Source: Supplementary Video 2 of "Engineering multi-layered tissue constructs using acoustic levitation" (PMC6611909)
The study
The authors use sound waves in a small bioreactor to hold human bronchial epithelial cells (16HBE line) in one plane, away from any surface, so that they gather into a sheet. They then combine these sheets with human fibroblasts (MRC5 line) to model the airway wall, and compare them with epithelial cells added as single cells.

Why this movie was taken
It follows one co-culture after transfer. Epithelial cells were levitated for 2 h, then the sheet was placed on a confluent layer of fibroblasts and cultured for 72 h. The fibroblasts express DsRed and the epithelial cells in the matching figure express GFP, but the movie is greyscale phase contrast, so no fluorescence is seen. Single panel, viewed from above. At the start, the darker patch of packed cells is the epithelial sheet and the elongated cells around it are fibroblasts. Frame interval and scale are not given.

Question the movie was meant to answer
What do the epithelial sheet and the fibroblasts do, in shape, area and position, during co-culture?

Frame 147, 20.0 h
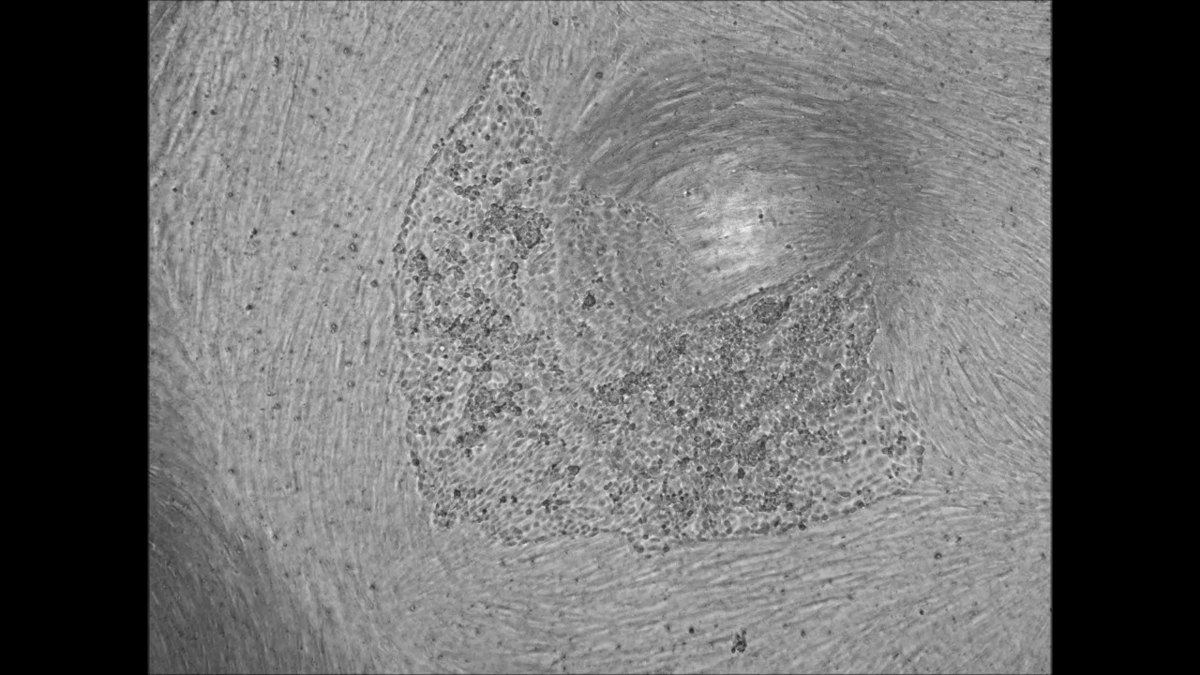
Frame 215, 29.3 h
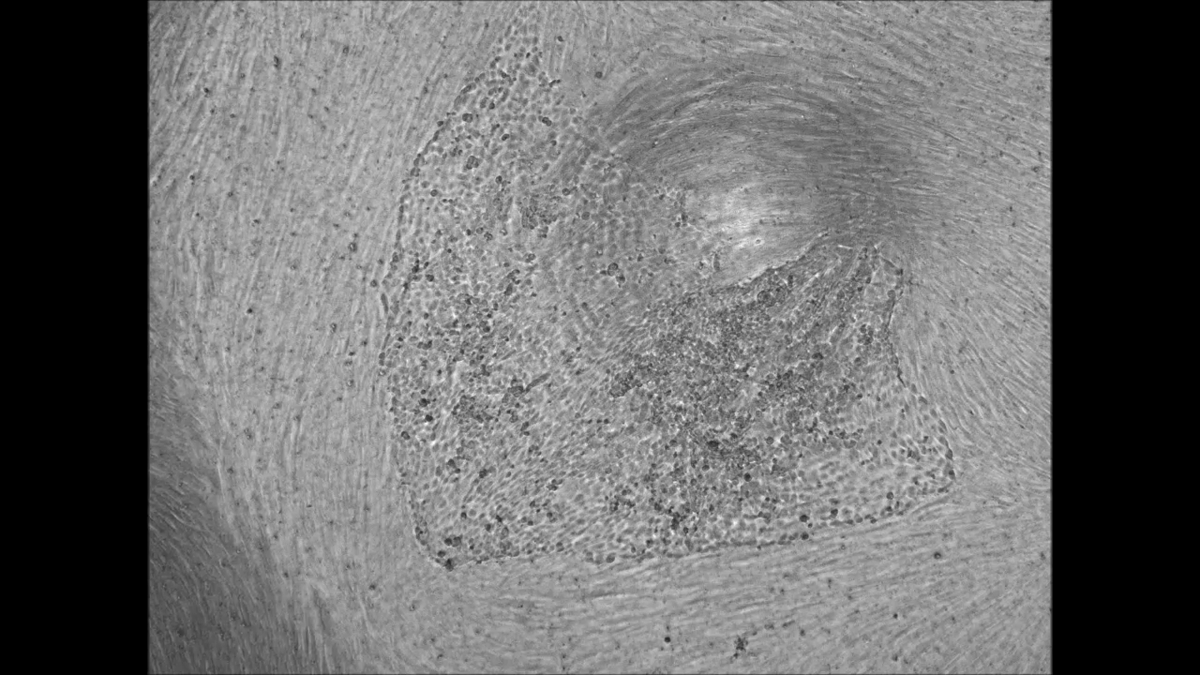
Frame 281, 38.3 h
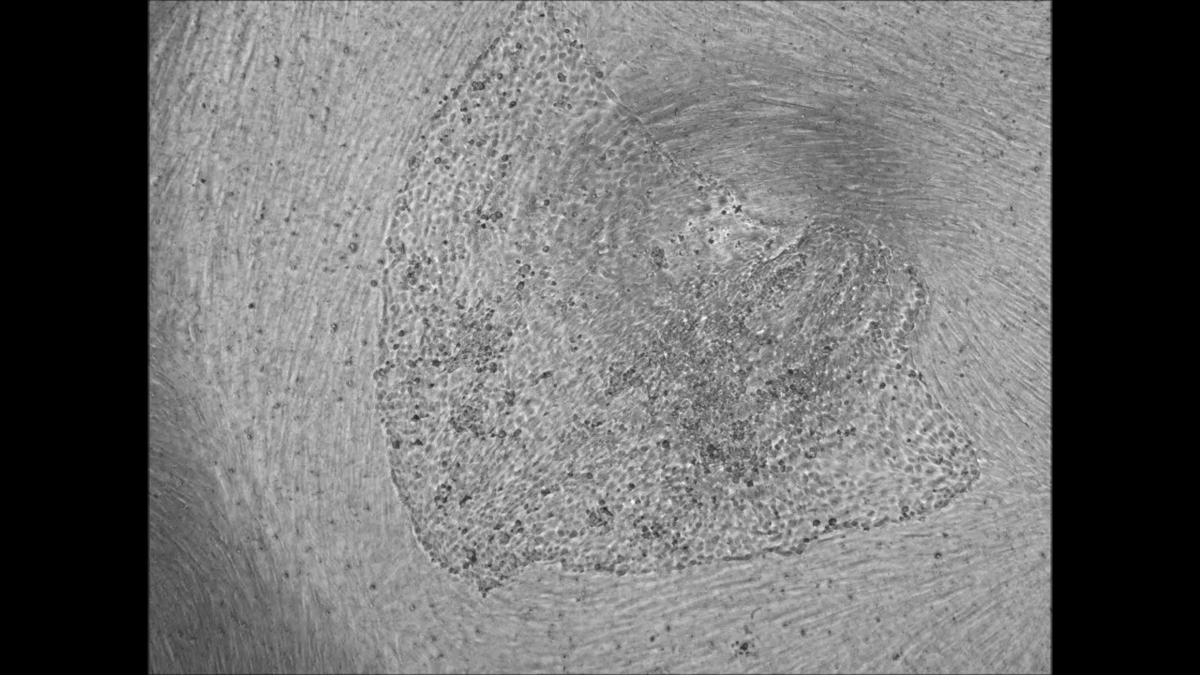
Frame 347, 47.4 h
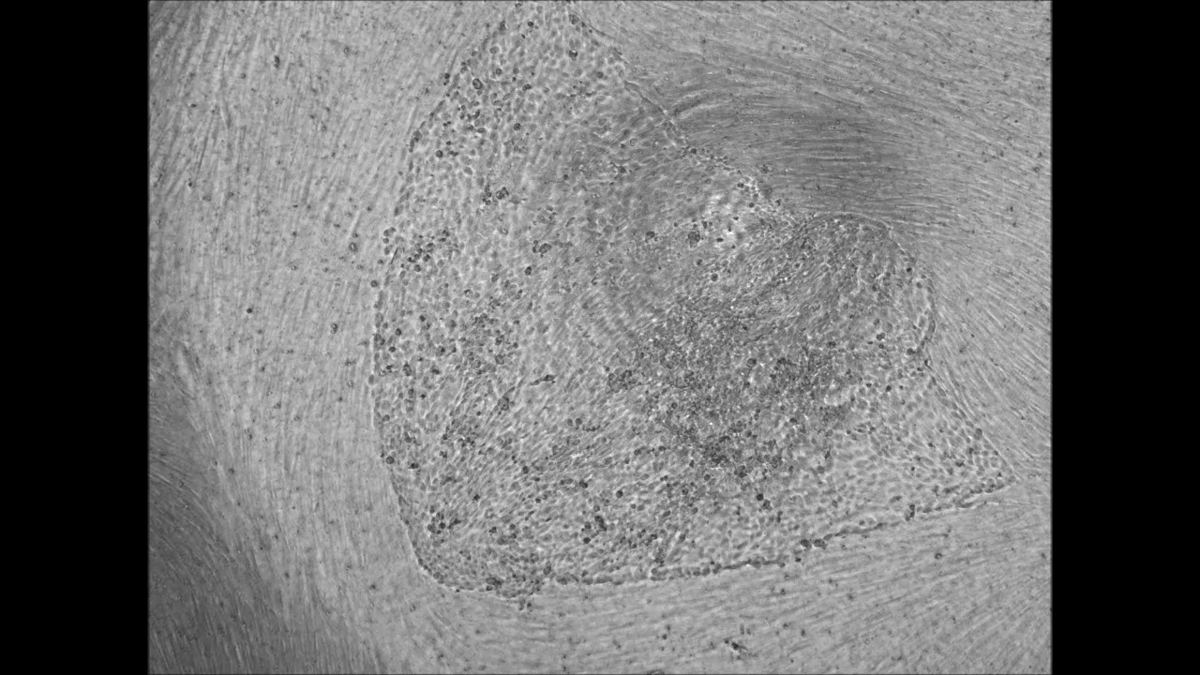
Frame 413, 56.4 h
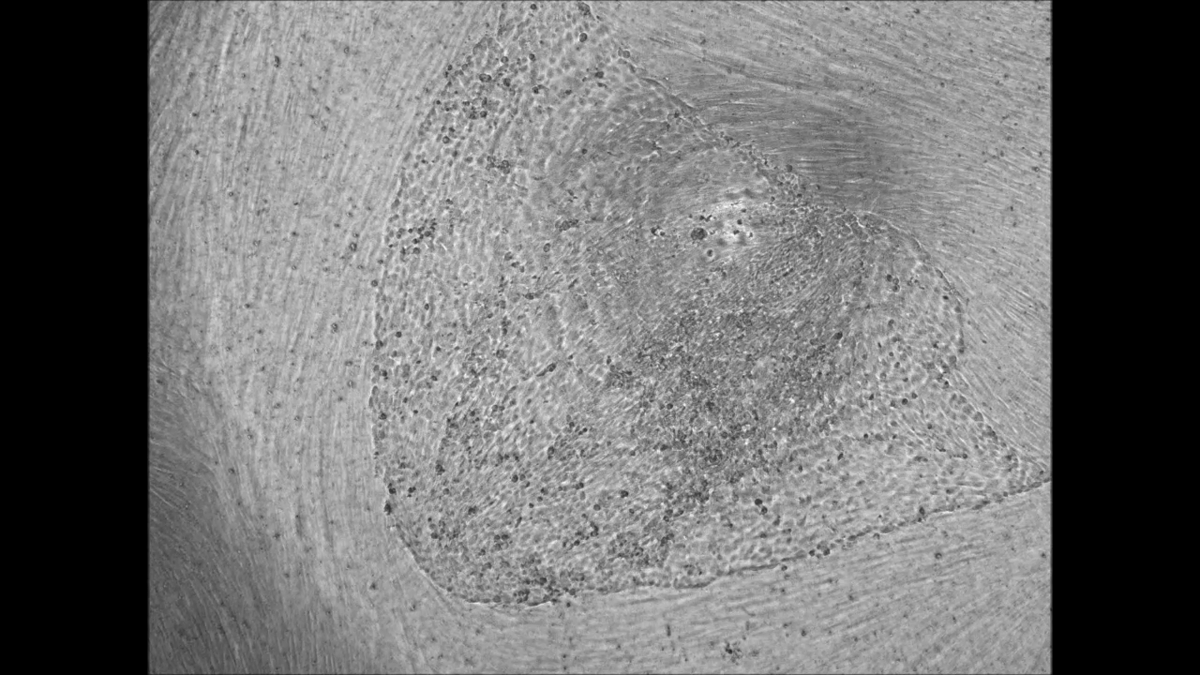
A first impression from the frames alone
Two epithelial edges that both lie roughly parallel to the fibroblasts behave in opposite ways: one stops, the other keeps crossing. Frames: the outer margin runs along its fibroblasts and stays within about a cell width from about 22 h to 72 h. The same lobe's whorl-facing flank also starts roughly parallel to the curved fibroblast bands, yet sweeps across band after band and over the whorl centre. Contact guidance (known: cells move more easily along aligned substrates than across them) explains the stop but not the crossing. Inference: a second cue acts on the whorl side. Candidates are tension closing the concave notch between the lobes, a thicker, softer or matrix-rich fibroblast mound, a pull toward the centre of a vortex-like orientation defect, or more epithelial cells feeding that edge. The notes describe both behaviours but do not treat them as a within-sheet contradiction of simple guidance.

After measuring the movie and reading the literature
Early fast edge runs along the fibroblasts
In one airway-cell sheet, the edge that seemed to cross fibroblasts freely was mostly running along them for the first 30 hours, which accounts for about half of its early speed advantage; the rest, and most of its later advantage, is unexplained.

An epithelial raft on confluent fibroblasts spread unevenly. The first reader saw the smaller lobe's outer margin stop while its other flank swept over a fibroblast whorl, judged both edges parallel to the fibroblasts, and concluded that contact guidance could not explain both.

The difference in speed is real: the whorl-side front was faster at 14 of 14 sampled times before 30 h, 10-15 um/h against 3-5, and 4 against 1 at the end. The outer margin slows rather than stops, gaining 27-99 um between 22 and 71 h. Drift is too small to matter.

The shared geometry is wrong for the first 30 h. The outer margin's fibroblasts lie near-parallel to it (70-72 deg), while the front meets its fibroblasts at 25-35 deg, more end-on at 14 of 14 times. Inside the curved arcs the fibroblasts run almost straight across the bright core and the front advances along them.

Angle matters generally: speed falls with angle at 37 of 38 sampled times and, before 30 h, within each of six outline groups; displaced director maps do not reproduce it. The larger lobe's edge facing the same whorl, but lying along its fibroblasts, moves at about half the flank's speed.

But angle is not enough. It accounts for 3.7 of the 6.9 um/h gap before 30 h, and for a quarter or less afterwards. At matched angle the front keeps about 2-3 um/h over the other edges, with bootstrap intervals above zero in all four periods. The late front is itself near-parallel (65 deg) yet still moves at 4 um/h. After 40 h angle hardly predicts speed on the outer and bottom edges, and the outer margin's 19 early end-on points did not advance. So the reader's reason was mistaken but the conclusion, a second influence, partly stands. Local curvature does not predict speed; fast neighbours help a little; texture as a stand-in for packing removes little. The right edge also advances when parallel, so the influence need not belong to the whorl. Thickness, matrix, traction and cell supply are untested.

The paper reports collective migration and shows two stills, with no direction analysis. Faster sheet spreading along aligned features is known on grooved silk (PMC3504005), and layers following an underlying layer's orientation are known in myoblasts (PMC10019763). This is a new case of a known kind, from one sheet; neither companion movie has a sheet edge to test it.

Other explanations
1. First reader's second cue on the whorl side. Its stated reason (flank early parallel) fails, but its conclusion gains support: at matched angle the front keeps an excess of 2.1 um/h at 5-30 h (bootstrap CI 0.8-3.6), 3.4 at 30-40 h (1.9-5.0), 1.9 at 40-55 h (0.9-2.9), 2.0 at 55-72 h (1.2-2.9) against all other named edges; against the outer margin only, 4.3, 5.5, 3.8, 3.2. Near-parallel points after 40 h: front 4.1 (n=517 correlated points), outer 1.0, bottom 1.8. But the right edge, away from the whorl centre, also moves 3.4 when parallel, so the excess is not unique to the whorl. About 75% that some second influence exists.
2. Dragging by end-on neighbours: parallel points go faster beside end-on ones (rho 0.23; variance explained 0.23 to 0.26; flank excess 2.6 remains). Contributes, 50%; contour smoothing may inflate it.
3. Notch-closing tension: local curvature does not predict speed (rho -0.06 to 0.07). About 15% as main driver; long-range tension untested.
4. Cell supply: image texture plus curvature raise variance explained from 0.21 to 0.24; flank excess 2.4 remains. Cells were not counted, so supply is not excluded.
5. Pull to a vortex centre: loops of 50-70 px round the bright core have charge 0; a +1/2-like defect sits to its right, near (680-700, 230-250); larger loops are unstable. About 10%.
6. Thick, soft or matrix-rich mound: untested; cannot be seen in phase contrast.
7. Drift, halo or segmentation artefact: unlikely.

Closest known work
Nearest: PMC3504005 (opened). Corneal-limbal epithelial sheets on grooved silk spread faster along than across the features, with 3-fold lower migration efficiency for perpendicular movement. Same: sheet-edge speed depends on angle to an aligned substrate. Differs: fixed straight grooves. Left as new: the substrate is a living, curved fibroblast layer, and an angle-independent residual remains.
PMC10019763 (opened): at stationary +1/2 defects a second myoblast layer migrates over the first in the direction of the first layer's cell bodies, with ECM proposed as mediator. Same: upper layer follows the lower layer's orientation. Differs: one cell type, no raft.
PMC5253696 (opened): carcinoma clusters on decellularised fibroblast matrix move faster and more directionally. Differs: no living layer, no edge-angle map.
PMC10372565 (abstract opening only): fibroblasts on ridges inducing defects; no epithelium.
My ten searches found no map of epithelial edge speed against the orientation of a living fibroblast layer; that is a limited search.

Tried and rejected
My first reading, that guidance explains most of the contrast, was rejected by a check (about half early, a quarter or less after 30 h). A check returned no output; rerun as a check. A check took only the longest contour and lost the upper-right front after the sheet touched the frame (seen); checks use all contours and replace its late values. Regressions in checks use a check's points (11-30 h and 11-34 h), so a few late ones may be missing. Drift from one debris patch was unreliable. Defect charge on large loops was unstable. Curvature and vortex-centre pull not supported; density tested only through texture.

